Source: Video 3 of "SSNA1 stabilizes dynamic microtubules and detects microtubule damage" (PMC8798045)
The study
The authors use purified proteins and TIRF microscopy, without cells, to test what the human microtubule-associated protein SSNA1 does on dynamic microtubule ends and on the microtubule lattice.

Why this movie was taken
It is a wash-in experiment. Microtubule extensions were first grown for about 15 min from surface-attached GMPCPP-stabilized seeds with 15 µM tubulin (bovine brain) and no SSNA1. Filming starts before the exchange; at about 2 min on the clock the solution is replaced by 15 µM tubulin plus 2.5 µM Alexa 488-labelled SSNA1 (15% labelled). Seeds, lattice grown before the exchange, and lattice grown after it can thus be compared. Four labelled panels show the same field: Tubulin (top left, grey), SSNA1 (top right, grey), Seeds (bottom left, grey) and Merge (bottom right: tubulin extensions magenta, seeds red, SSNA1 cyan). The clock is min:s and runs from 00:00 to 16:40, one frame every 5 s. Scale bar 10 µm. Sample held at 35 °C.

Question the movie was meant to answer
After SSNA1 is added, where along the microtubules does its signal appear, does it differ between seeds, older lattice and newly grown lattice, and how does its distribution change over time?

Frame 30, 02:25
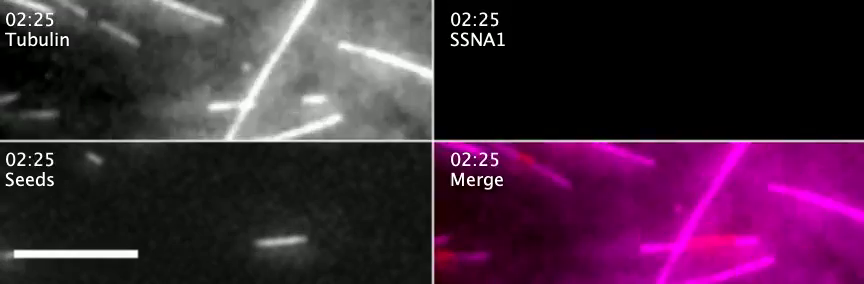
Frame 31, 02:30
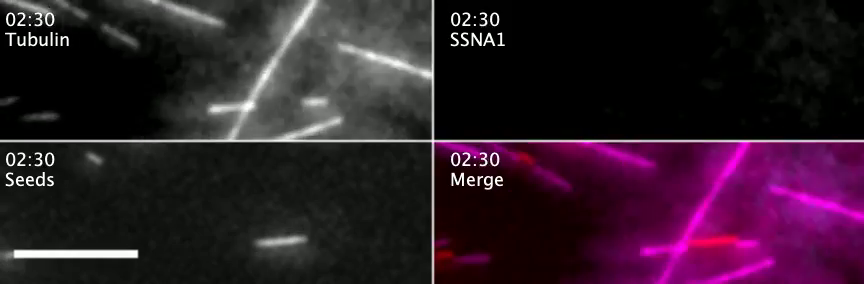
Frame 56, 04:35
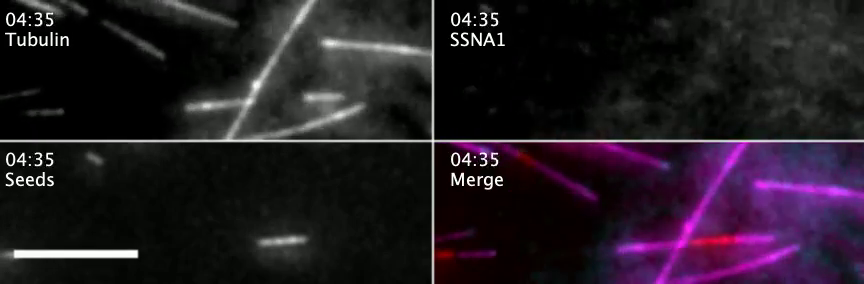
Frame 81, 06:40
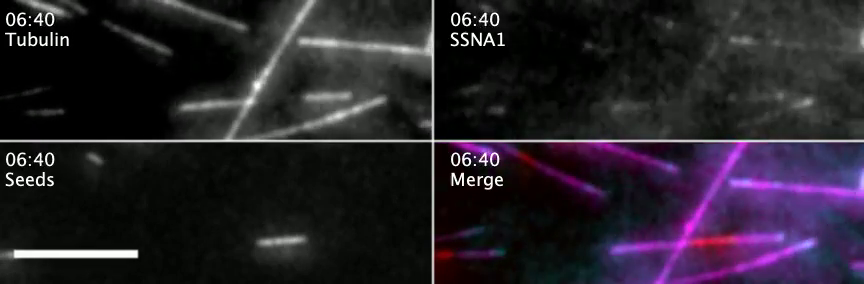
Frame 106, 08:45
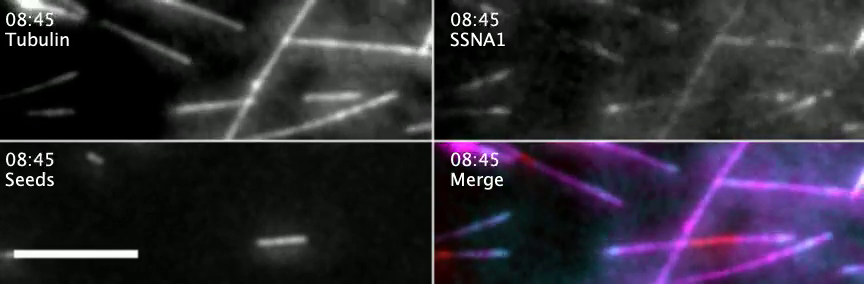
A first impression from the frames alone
About 2 µm of lattice grown after the exchange never becomes densely labelled. Seen: the dense SSNA1 stretch begins near the 06:40 tip, not at the 02:25 tip. The lattice in between stays little brighter than old lattice to the end, and the inner edge does not move. Inference: growing with SSNA1 in solution is not enough. Dense assembly may need a short window after polymerization (an open end, a GTP/GDP-Pi state or a transient defect), and effective SSNA1 may have been too low during that window for the first ~4 min. Lattice that missed the window would stay refractory.

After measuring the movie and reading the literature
SSNA1-poor gap behind dense stretch is real
After SSNA1 was added, this microtubule grew about 2 µm that stayed only lightly labelled before a dense SSNA1 stretch began at its tip; the authors' own figure already plots this gap, and another of their movies shows that old lattice can still gain dense patches later.

One test went against my first reading. I had proposed that SSNA1 stretches start where tips stall or are rescued. Across 12 bright patches on seven ends, dwell was in the top third at 3 of 12, and 0 of 12 lay near a rescue, with 2 expected by chance. SSNA1 does correlate with dwell on three ends, but the trigger claim is withdrawn as a general statement.

The observation itself stands. The central microtubule's long extension collapses during the exchange and regrows from about 02:10. The first 1.5-2.3 µm past the 02:25 tip stays at 29 units of SSNA1 at the end, against 122 in the dense stretch and 20 on old lattice, with nothing above zero on shifted lines over the gap. The inner edge is fixed at 180-181 px. The gap is two to four times old lattice for several minutes and creeps upward. On this end the stretch brightened while the tip sat still from 06:05 to about 09:05; cause is untested.

Fixed edges are general in this field: 12 of 12 patches shift by at most 2.5 px inward, and 12 of 12 brighten within a minute of the tip passing. The deep gap is not general: lattice inside the patch is below half the patch signal in 5 of 12. Slow SSNA1 arrival probably contributes, since background climbs throughout. It is unlikely to be the sole cause, because three segments grown later also stay weaker, one of them strongly.

A window lasting minutes therefore remains possible; permanent refusal does not fit. In Video 2, 28 of 33 bright late patches appear on lattice or seed at least 9 min old. At 23 of 33 tubulin also rises, so landed material may explain those; the remaining 10 are all old. Stabilized GMPCPP microtubules coat without growth. Video 2 used 5 µM SSNA1 and 9 µM tubulin, so a concentration effect is not excluded. The decisive tests, a dye switch at the exchange, a dose series and a longer wash-in movie, cannot be run here.

The paper already holds the result. Figure 3B appears to be this microtubule, with boundary lines and the stretch starting outside them; Figure 3D plots the 2 µm offset. The text says stretches initiate at growing ends and expand only outward. CSPP1 behaves similarly. What is left as new is a gap length and an edge count from one field.

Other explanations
1) Slow SSNA1 arrival or cooperative ripening delays the start. For: background on the left is near zero to about 05:00 and still rising at 16:40 (display clipped, surface adsorption inseparable); dwell times lengthen over 10 min; Video 2 also starts sparse. Against as sole cause: three segments made after about 08:45 also stay at 0.41, 0.56 and 0.58 of dense neighbours (56/138, 42/75, 51/88), though only the first contrast is strong. Sole cause 0.25, contributor 0.65.

2) Short window after polymerization, then refractory (first reader). For: no inward filling in 12 of 12 and brightening at tip passage. Against permanence: Video 2, 28 of 33 late patches at age 9 min or more and 20 of 33 at 20 min or more; some are on seeds. Tubulin rises 1.5-fold or more at 23 of 33, so these may be landed oligomers or bundles; the other 10 of 10 are at age 9 min or more, 7 at 20 or more. Sparse positions that at least double: 41-89% on six microtubules. GMPCPP microtubules coat without growth, in a check and in four repeats of Figure 4 supplement 1. Caveat: 5 µM SSNA1 and 9 µM tubulin in Video 2. Permanent 0.07; preference lasting minutes 0.4.

3) Drift, focus, illumination, bleaching. Against: fixed edges, adjacent regions, shifted-line controls; brief tubulin dropouts such as 07:05 recover at once. 0.03.

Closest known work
PMC8798045 (opened): source; apparently the same microtubule, same gap plotted, same end-initiated one-way model. Left as new: only the gap length and the edge statistics.
PMC9948759, CSPP1 (opened): confined accumulation zones start at slowed or pre-catastrophe growing ends. Same banded pattern; differs in protein, luminal site and nanomolar concentration, and the trigger there was tested, whereas here my stall test failed.
PMC12350680, SSNA-1 structure (opened): self-assembly, co-polymerization, branching; the passages read have no live lattice-age data.
Rai et al. 2020, taxanes: not opened, known through citations in the two papers above.

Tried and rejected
Stall or rescue as general trigger (3 of 12 and 0 of 12). Drift or flank bias (shifted lines). Gap lattice predating the exchange (regrowth seen). Exchange delay as sole cause (three late sparse segments). Permanent refractoriness. Correction: my first report gave 25 of 31 late patches in Video 2; recounting a check gives 28 of 33. Limits: tip tracking is unreliable at crossings (restricted ranges used, one glitch on RL bridged), intensities are display-scaled, and the 12 patches are from one field.

